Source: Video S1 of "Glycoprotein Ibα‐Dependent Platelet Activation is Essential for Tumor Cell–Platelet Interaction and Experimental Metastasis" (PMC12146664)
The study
The authors inject B16F10 mouse melanoma cells into the veins of mice and image living tissue by spinning disk intravital microscopy. They compare wild-type mice with mice lacking the C-terminal end of GPIbα (10aa-/-) or lacking PKCα, and with wild-type mice given PKC inhibitors, to test what these do in platelet-tumor cell interaction.

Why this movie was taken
If it is Video S1, it shows the lung of a live wild-type mouse 5 minutes after cell injection. Genotype, treatment and time after injection (5 minutes or 6 hours) are not printed in the frames. Red is platelet (thrombus) fluorescence; green is most likely the B16F10 cells. The faint purple background is not explained. Single panel; the printed clock runs from 0 to about 4 min 57 s, about 3 s per frame on average. Scale bar 10 µm.

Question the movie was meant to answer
How are platelets and injected tumor cells arranged relative to each other in the living lung, and does this change during the recording?

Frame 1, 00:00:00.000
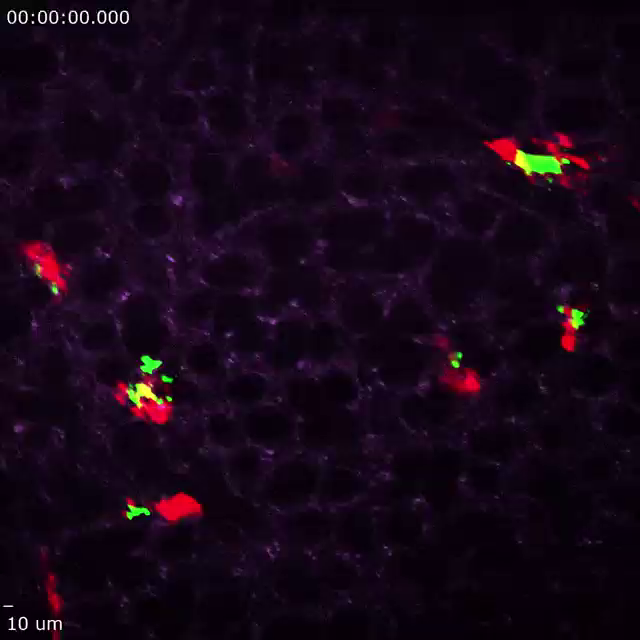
This is the surface of a living lung, where air-filled alveoli, the dark rounded spaces, are separated by thin walls packed with capillaries. The faint mesh between the spaces is probably those septa, though its label is unexplained. Capillaries here are only several micrometres wide, so melanoma cells injected into a vein, typically 15 µm or more across, tend to stop in this first bed they meet; one study of melanoma cells in mouse lung saw mostly multicellular aggregates held in larger vessels, with platelet integrin GPIIb promoting their arrest within minutes [PMC5333841]. In other work, platelets bound to tumor cells also hinder killing by NK cells. GPIbα, the platelet receptor for von Willebrand factor, signals through its cytoplasmic tail; the study asks whether that tail and PKCα control this partnership.

At the start, tumor cells and platelets are already together: nearly every patch of tumor signal touches or lies close to a platelet mass. The largest tumor body, roughly 50 µm long and 20 µm wide, has platelets at both ends and is probably a deformed cell or small cluster filling a vessel wider than a capillary. Elsewhere the tumor signal is broken into pieces, some smaller than a whole cell, so these may be fragments or optical slices of cells. Overlapping signal suggests close contact but cannot prove binding. One elongated platelet mass has no visible tumor partner, at least in this plane.

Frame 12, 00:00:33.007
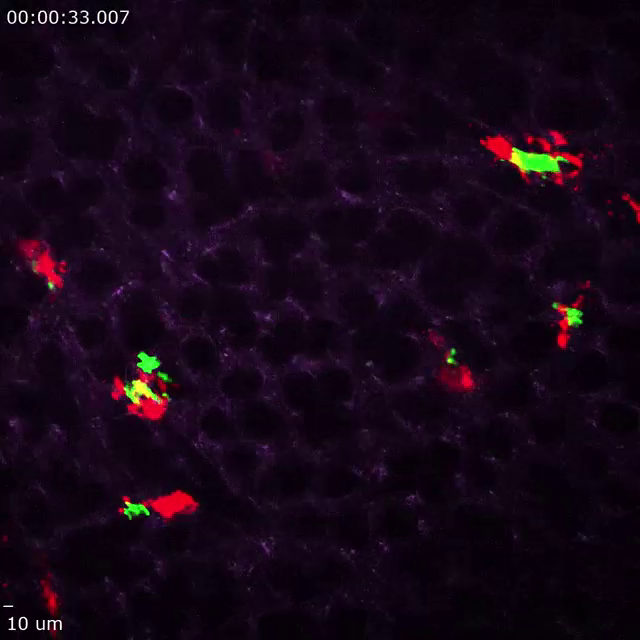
Tumor cells and platelets stay lodged together over these 33 seconds: every tumor-platelet group seen at the start is still there, and none breaks loose or travels along a vessel. Platelets, tumor pieces and septa move back and forth by several micrometres, as breathing would drive them, but not always in step. At 0:21 the platelets swing about 5 µm one way and the tumor pieces about 6 µm the other, and by 0:24 they lie together again. Separate groups do this in unison, so the lung probably moves between the exposures of the two labels while the groups ride with it.

Between 0:21 and 0:24 several sites change at once and stay changed. The second tumor piece along the far-left platelet mass loses more than half of its signal, the faint platelet mass near the rightmost group loses about a third, and tiny platelet specks appear away from the groups. Cells and thrombi in separate vessels would hardly change together in seconds, so the focal plane probably shifted. The specks are then more likely to be clusters already present than new arrivals. The lone elongated platelet mass also loses its upper end at this time, perhaps for the same reason. Net thrombus growth is not evident.

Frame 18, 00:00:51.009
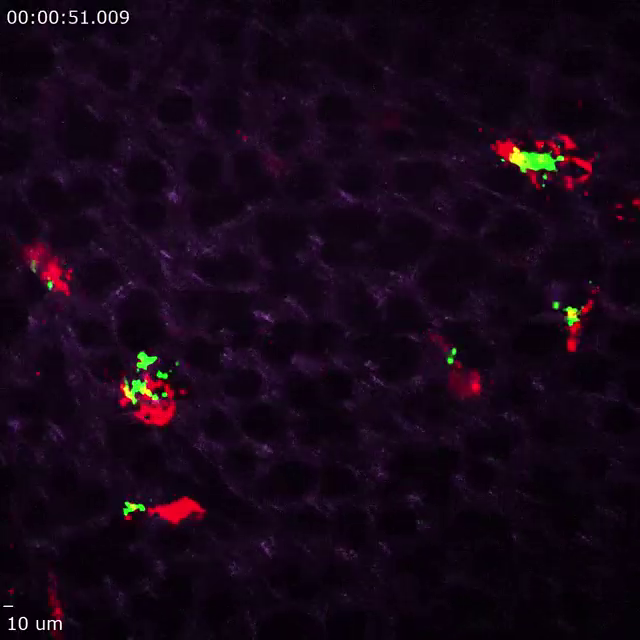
The tumor-platelet groups remain arrested: over these 18 seconds none breaks free, and no platelet mass grows steadily. The label offset returns at 0:36, when platelets shift about 6 µm and then swing back by 0:39, and it grows larger at the end.

In the last 3 seconds the platelets appear to pull away from the tumor signal, most clearly at the main mass of the lower-left pair, and overlap drops in the fragmented group. Platelet masses across the field move together by about 6 µm, while tumor pieces move about 9 µm the opposite way and the septa follow the tumor pieces by a smaller distance. Separate thrombi in different vessels would not detach together in one direction within 3 seconds; more likely the lung moved between exposures of the two labels. The gap is therefore not evidence of lost adhesion.

Holes in the fragmented group's platelet mass are seen at 0:36, close, and are seen again at 0:51. That coming and going with the swing suggests different optical slices of a loosely packed aggregate better than lasting remodelling.

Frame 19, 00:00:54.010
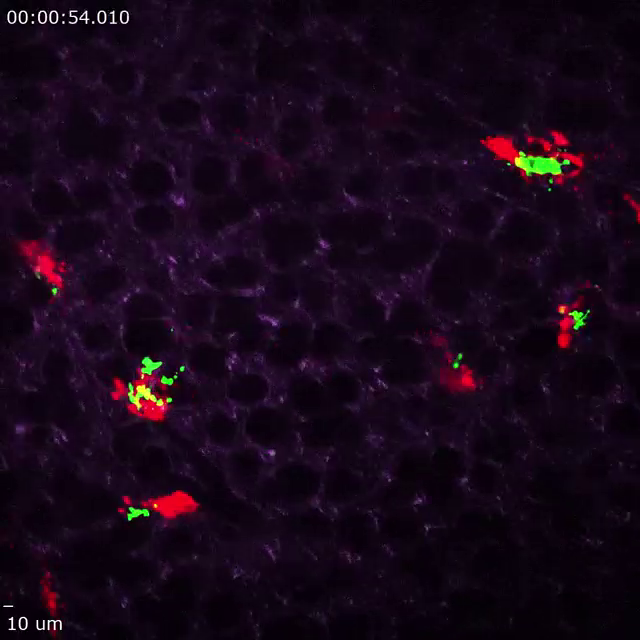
The tumor-platelet groups are still lodged where they were, and the apparent separation has largely reversed within 3 seconds. At the lower-left pair, the platelet mass again touches the tumor piece. Across the field the platelet masses shift one way by several micrometres, while tumor pieces and alveolar walls shift roughly the opposite way. Aggregates in separate vessels would not all move against their own vessel walls together, so this supports lung motion between exposures of the two labels, rather than detachment and re-adhesion.

The same shift restores overlap in the fragmented group but removes most of it in the rightmost group, where the tumor signal now sits beside the platelets. Overlap in a single frame is therefore a poor measure of binding; staying together over many frames is better evidence. The holes in the fragmented group's platelet mass have mostly filled, which favours a change of optical slice over remodelling, though platelets shifting within a loose aggregate cannot be excluded.

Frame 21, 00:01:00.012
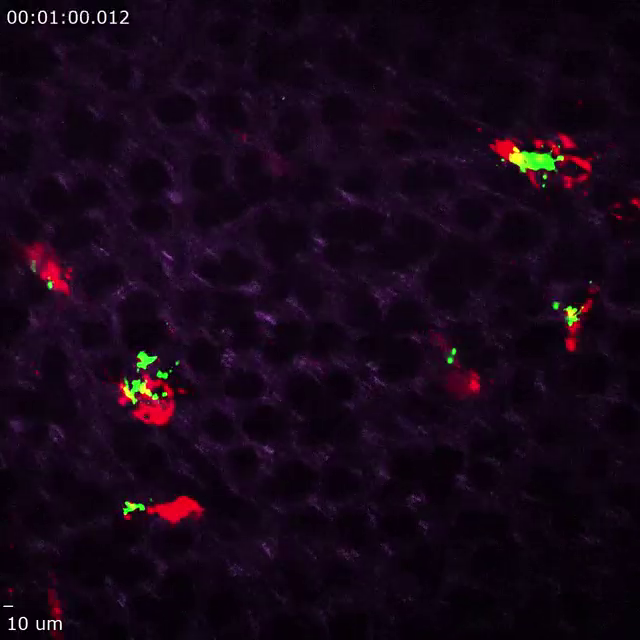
The tumor-platelet groups stay arrested, and the apparent separation of platelets from tumor cells now recurs. Nothing moves much for 3 seconds; then every platelet mass shifts one way by several micrometres while tumor pieces and alveolar walls shift the opposite way, much as about 9 seconds earlier. A repeatable, field-wide displacement fits breathing-related motion between exposures, whereas true detachment would be local and unlikely to reverse. As before, overlap falls in the fragmented group and returns in the rightmost one.

The holes in the fragmented group's platelet mass also return with the shift. That strengthens the optical-slice reading: the aggregate probably has a lasting, uneven structure that is cut at different depths. Platelets at one end of the large tumor body likewise appear as an open loop in this plane, perhaps lining the vessel or wrapping an unseen part of the cell, though neither is resolved. There is still no sign of net platelet growth or loss.

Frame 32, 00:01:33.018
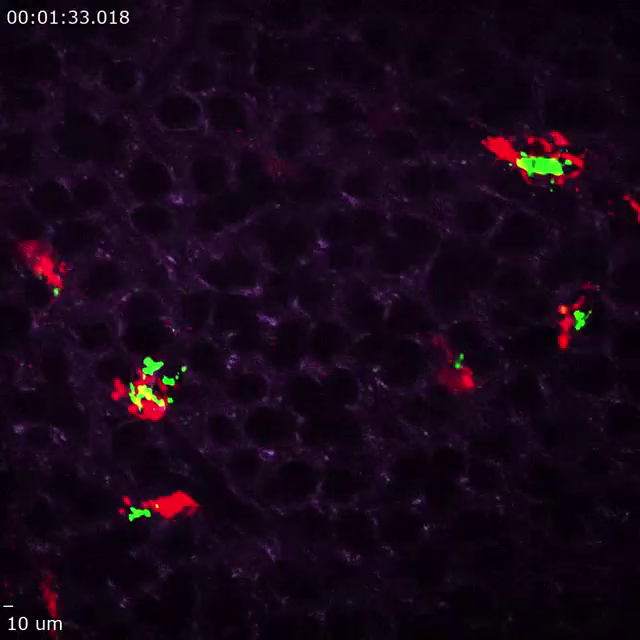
The tumor-platelet groups hold for another 33 seconds: none leaves its site, no new tumor cell arrives, and no platelet mass grows steadily. The main displacement reverses within the first few seconds, and later shifts of several micrometres come and go across the field, still fitting breathing rather than adhesion and release.

The tumor pieces in the fragmented group keep nearly the same spacing, so they are probably held together, either as parts of one deformed cell or cluster or as fragments trapped in the same aggregate. Small platelet patches appear on the far side of the lower-left tumor piece, and one end of the large tumor body now sits inside the platelet loop. Platelets may therefore partly surround these cells, as the earlier wrapping idea suggested, but the offset between labels leaves the true fit uncertain. This looks like a stable thrombus holding arrested cells, with any assembly mostly before recording began.

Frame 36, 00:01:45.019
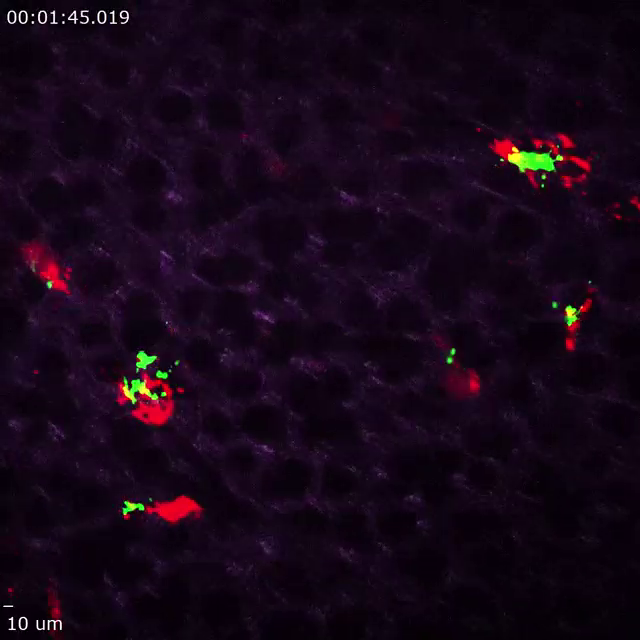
The tumor-platelet groups remain arrested and no platelet mass shows net growth, although their apparent contacts cycle twice in 12 seconds. Platelets and tumor cells shift oppositely by several micrometres over two exposures, return almost to the starting arrangement, then shift again. Platelets binding and releasing in separate vessels would not keep such shared timing, so breathing sampled at different phases by the two labels remains the best explanation.

The cycle also tests the wrapping idea. The tumor end that lay inside the platelet loop now sits mostly outside it, while the body's other end overlaps the opposite platelet mass. At the lower-left pair, platelet signal seen beyond the tumor piece now partly overlaps it. My earlier suggestion that platelets partly surround these cells is therefore weaker: they stay close, but which side they cover depends on the phase. Holes in the fragmented group's platelet mass reappear in the shifted phase, supporting a lasting, uneven aggregate rather than remodelling.

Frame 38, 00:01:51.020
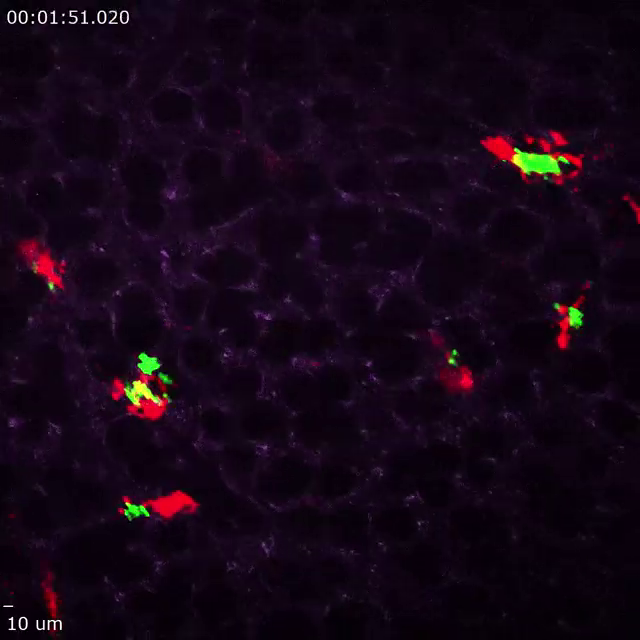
The tumor-platelet groups stay arrested while breathing carries the labels past one another in two different ways. In the first 3 seconds the tumor pieces shift about 8 µm and the septa about 6 µm the same way, while the platelets hardly move, so at 1:48 all three lie at the same end of the swing. There the lower-left tumor piece touches the small platelet patches on one side and meets the tip of the main mass on the other. Then platelets and septa shift about 8 µm together and the tumor pieces follow in the same direction by only about 3 µm, so the rightmost tumor signal ends up beside its platelets. No platelet mass grows steadily.

The tumor cells' apparent shape changes as well. At 1:51 the rightmost tumor pieces form a broader patch, a speck beside the large tumor body disappears, and a small piece in the fragmented group fades. Cells would hardly fuse or reabsorb fragments at several sites within 3 seconds, so these are more likely different optical slices of lobed, deformed cells, although some true fragments may be present. At the right margin a separate platelet streak slides into view while the nearby dots dim, so this is not consolidation or new aggregation.

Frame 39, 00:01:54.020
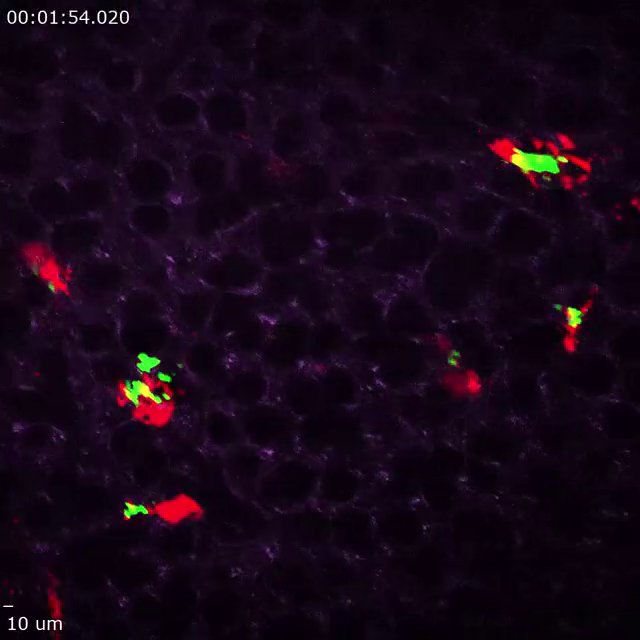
The tumor-platelet groups remain arrested, with no detachment, arrival or net platelet growth in these 3 seconds. Platelet masses shift together by roughly 5 to 8 µm and the alveolar walls move with them, while the tumor pieces barely move. Tumor cells lodged in these walls should travel with them, so each label was probably captured at a different moment of the breathing cycle. The platelets keeping pace with the septa fits thrombi anchored in the lung vessels.

Contacts change as the offset predicts: tumor signal again overlies platelets in the rightmost group, and the lower-left tumor piece covers small platelet patches that lay beside it. At the right margin the platelet streak slides mostly out of view and the neighbouring dots brighten, which supports reading them as two structures rather than one that consolidates and splits. The platelet loop at the large tumor body keeps its outline but thins in places, more likely a new optical slice than disassembly, while a small hole persists in the fragmented group's aggregate.

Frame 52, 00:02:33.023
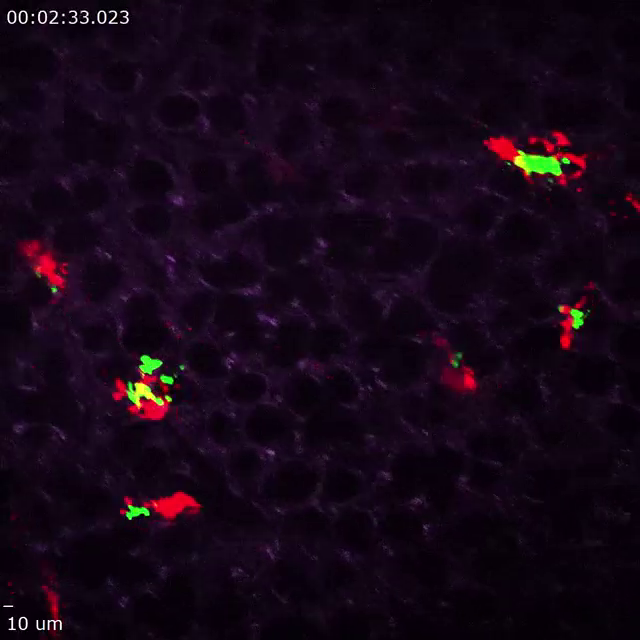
The tumor-platelet groups remain arrested for another 39 seconds: none leaves its site and no platelet mass grows steadily. Breathing keeps swinging the labels apart throughout. Platelets and tumor pieces are offset at 2:00, at 2:15 to 2:18, at 2:24 and most strongly at 2:30, and fall back within seconds each time. At 2:30 the platelets shift about 7 µm one way while tumor pieces shift about 11 µm and septa about 6 µm the opposite way, and this is nearly undone by 2:33. Mice breathe much faster than one frame per 3 seconds, so each frame samples an arbitrary point in the cycle and the slow rhythm seen here is not the breathing rate itself.

The strong swings are a good test of stability, because the groups return after each one. The fragmented group recovers its band of overlap and the spacing of its main tumor pieces, the lower-left tumor piece stays among its platelets, and platelets persist at both ends of the large tumor body, including the loop at one end. The aggregates therefore behave as settled thrombi holding tumor cells, although slow platelet exchange within them would go unseen. Small tumor pieces in the group next to the rightmost dim at 2:33, which could be a focus change rather than loss.

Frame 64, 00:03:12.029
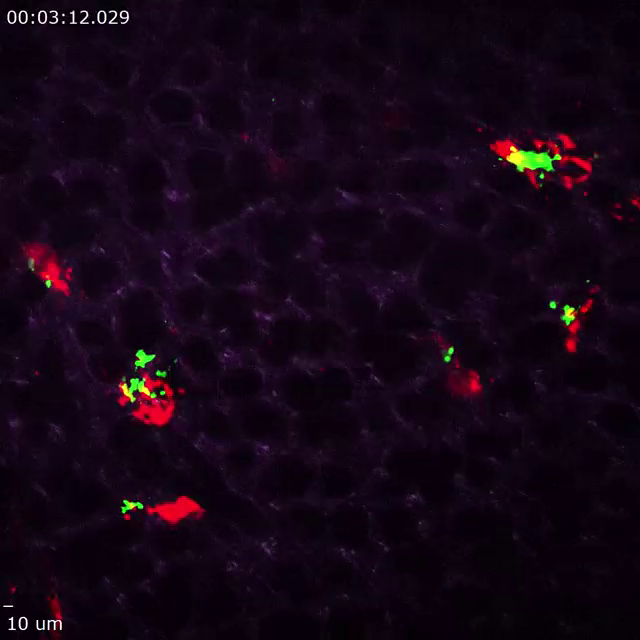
The tumor-platelet groups remain arrested for these 39 seconds, with no net platelet growth. The platelet-tumor offset keeps switching: it is present at 2:36, reversed at 2:42, small from 2:45 to 2:54, reversed at 2:57, back at 3:00 and 3:06, and largest at 3:12. Breathing sampled at varying phases explains this; detachment would not displace separate thrombi alike.

At 2:48 and 3:03 platelets, tumor pieces and septa all lie at the same end of the swing, so these frames probably show the truest fit. There the fragmented group's tumor pieces overlap the platelet aggregate around its gap, and the lower-left tumor piece touches platelet patches on one side and comes within a micrometre or two of the main mass on the other. The fragmented group's pieces keep their spacing, so they are not visibly breaking up.

One platelet mass does change. The lone elongated mass in the lower-left corner, which has no tumor partner, loses roughly half of its visible signal and its tip draws back by several micrometres, while the septa beside it stay in place. It may be losing platelets or sliding along its vessel, or an obliquely running vessel may be leaving the focal plane.

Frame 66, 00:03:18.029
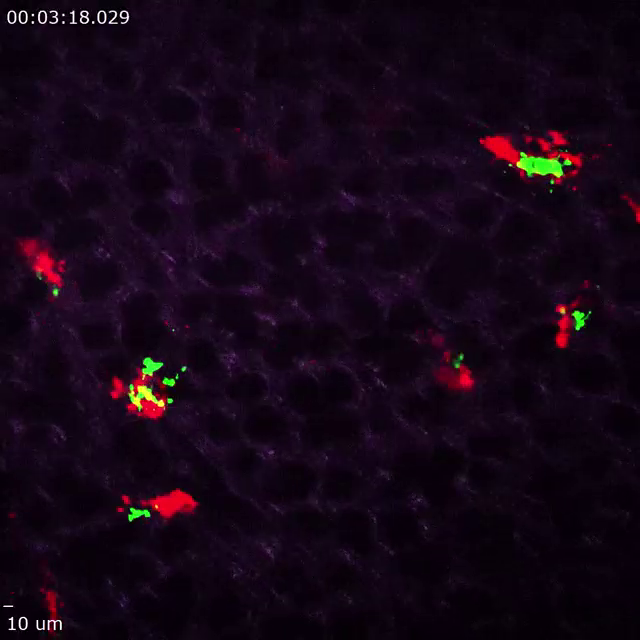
The tumor-platelet groups remain arrested, and the offset between them reverses. In the first 3 seconds septa shift about 5 µm and tumor pieces about 3 µm while the platelets stay still; then platelet masses shift together by about 7 µm, tumor pieces move about 8 µm the opposite way, and the septa hardly move. Three structures that must ride in the same tissue move at different moments, so breathing caught at different phases explains this better than tissue drift or detachment.

The reversal also shows that the tumor pieces are lasting structures. In the rightmost group the separate tumor dot keeps its spacing from the main piece but now lies over platelets, and the second piece along the far-left platelet mass is likewise partly covered. In the fragmented group the outlying pieces keep their spacing and a tiny one at its edge grows clearer. That group's aggregate loses its obvious gaps, one end of the large tumor body now lies within the platelet loop, and the platelet streak at the right margin slides further into view. None of this is evidence of net growth.

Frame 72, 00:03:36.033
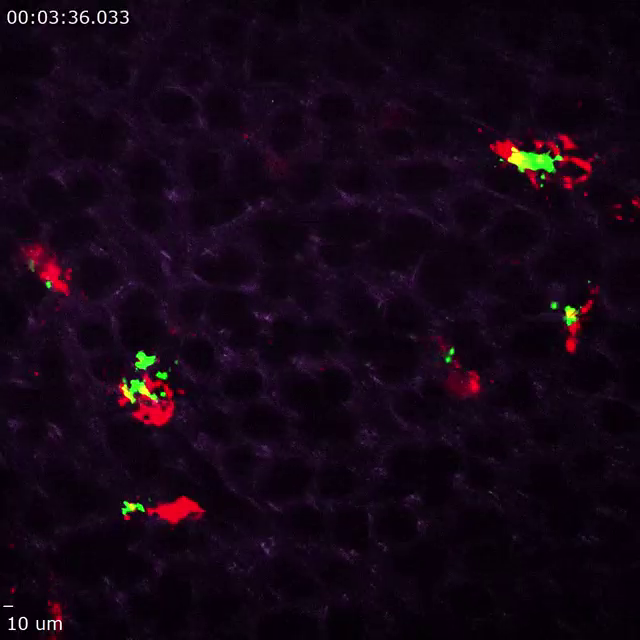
The tumor-platelet groups remain arrested, with no arrival, detachment or net platelet growth, while the offset between platelets and tumor cells cycles repeatedly in 18 seconds. It appears at 3:21, reverses at 3:24, returns at 3:27, eases through an intermediate position to reverse by 3:33, then is large at 3:36. Breathing sampled at varying phases explains these graded, field-wide swings better than adhesion switching on and off.

The structures follow the same rhythm. By 3:36 gaps reopen in the fragmented group's aggregate, the large tumor body's end moves clear of the platelet loop, and the rightmost group's tumor dot again stands apart from the platelets. The tiny piece at the fragmented group's edge fades and returns with each swing, as a piece near the limit of the focal plane would, so its brightness says nothing about fragmentation. The larger outlying pieces persist in every phase, but whether they join an unseen part of a deformed cell remains unresolved.

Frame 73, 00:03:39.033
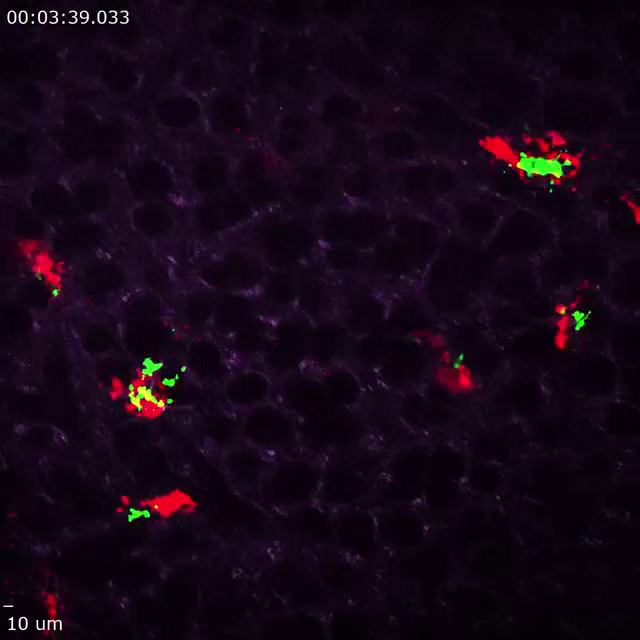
The tumor-platelet groups remain arrested, with no detachment, arrival or net platelet growth, as breathing again changes their apparent contacts. Platelet masses shift together by roughly 8 to 12 µm, while tumor pieces shift the opposite way and alveolar walls follow the tumor pieces by a smaller amount. Overlap rises in the fragmented group. In the rightmost group the main tumor piece now stands beside the platelets while its separate dot keeps its spacing and comes to lie over them, so the dot is hidden rather than lost. The fragmented group's platelet gaps mostly close, and one end of the large tumor body moves into the platelet loop, as in earlier swings.

At the lower-left pair, the small platelet patches and the main mass move together and keep a similar gap, while the tumor piece shifts relative to both. These platelets are therefore probably anchored in the same stretch of vessel. The tumor cell may occupy the gap between them, but the offset between labels hides its true position.

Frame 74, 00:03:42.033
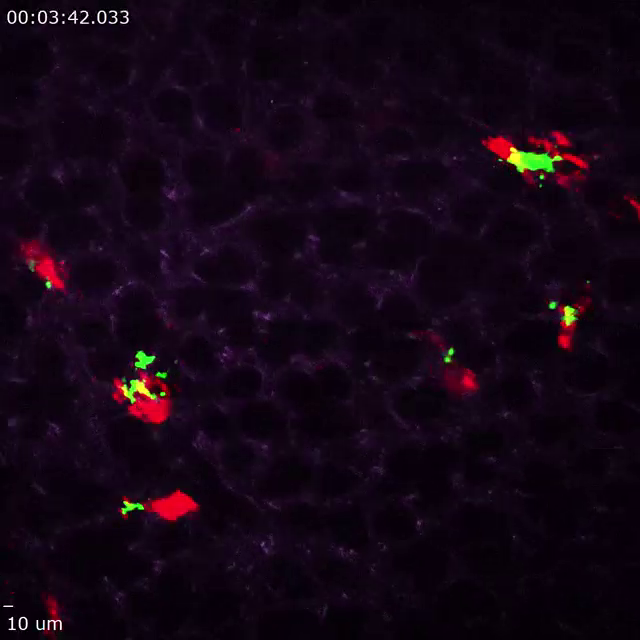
The tumor-platelet groups remain arrested, with no arrival, detachment or net platelet growth. This time the tumor pieces and alveolar walls do most of the moving: they shift together by roughly 8 to 10 µm, while the platelet masses move only a few micrometres, roughly the opposite way. Tumor cells wedged in septal vessels would move with the walls like this. The lagging platelets probably reflect a different breathing phase at their exposure rather than looser anchorage.

At the lower-left pair, the tumor piece now covers the small platelet patches and nearly bridges the gap to the main mass. That is compatible with a cell held between platelets, but the offset still hides the true fit. The rightmost group's dot and the second piece along the far-left platelet mass come clear of the platelets again, while the fragmented group's tiny edge piece nearly fades. A gap also reopens in that group's aggregate, again favouring a changed optical slice over fragmentation or remodelling.

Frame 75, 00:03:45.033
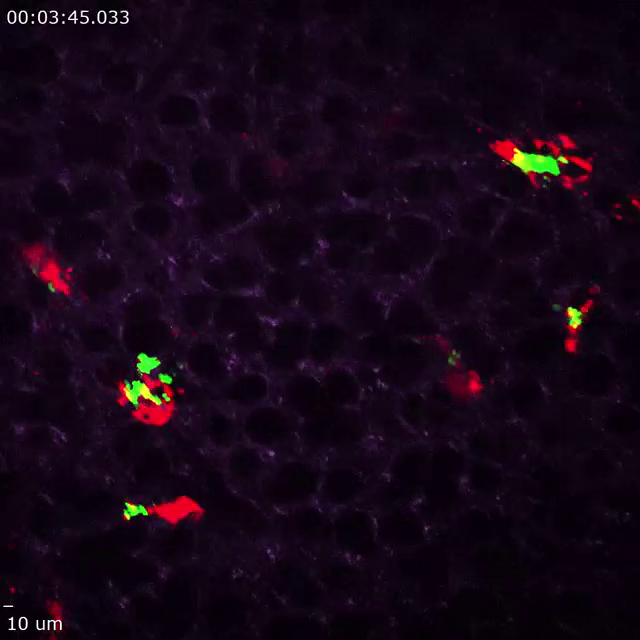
The tumor-platelet groups remain arrested, with no arrival, detachment or net platelet growth. This time tumor pieces, platelet masses and alveolar walls all shift the same way, by roughly 5 to 10 µm, so tumor cells and platelets keep nearly the same relative positions while the lung moves. That is what cells and thrombi lodged in the same septal vessels should do, and it supports the view that the earlier opposing swings came from the timing of the exposures.

At the lower-left pair, the tumor piece still covers the small platelet patches and now meets the tapered end of the main mass. A cell held between platelets is therefore somewhat more plausible, though binding is not shown.

Small tumor pieces dim together in the far-left, rightmost and neighbouring groups, while the platelet loop beside the large tumor body becomes sharper. Simultaneous changes at separate sites favour a shifted optical slice over cell loss or thrombus remodelling. At the right margin the streak slides outward, leaving the neighbouring dots clearer.

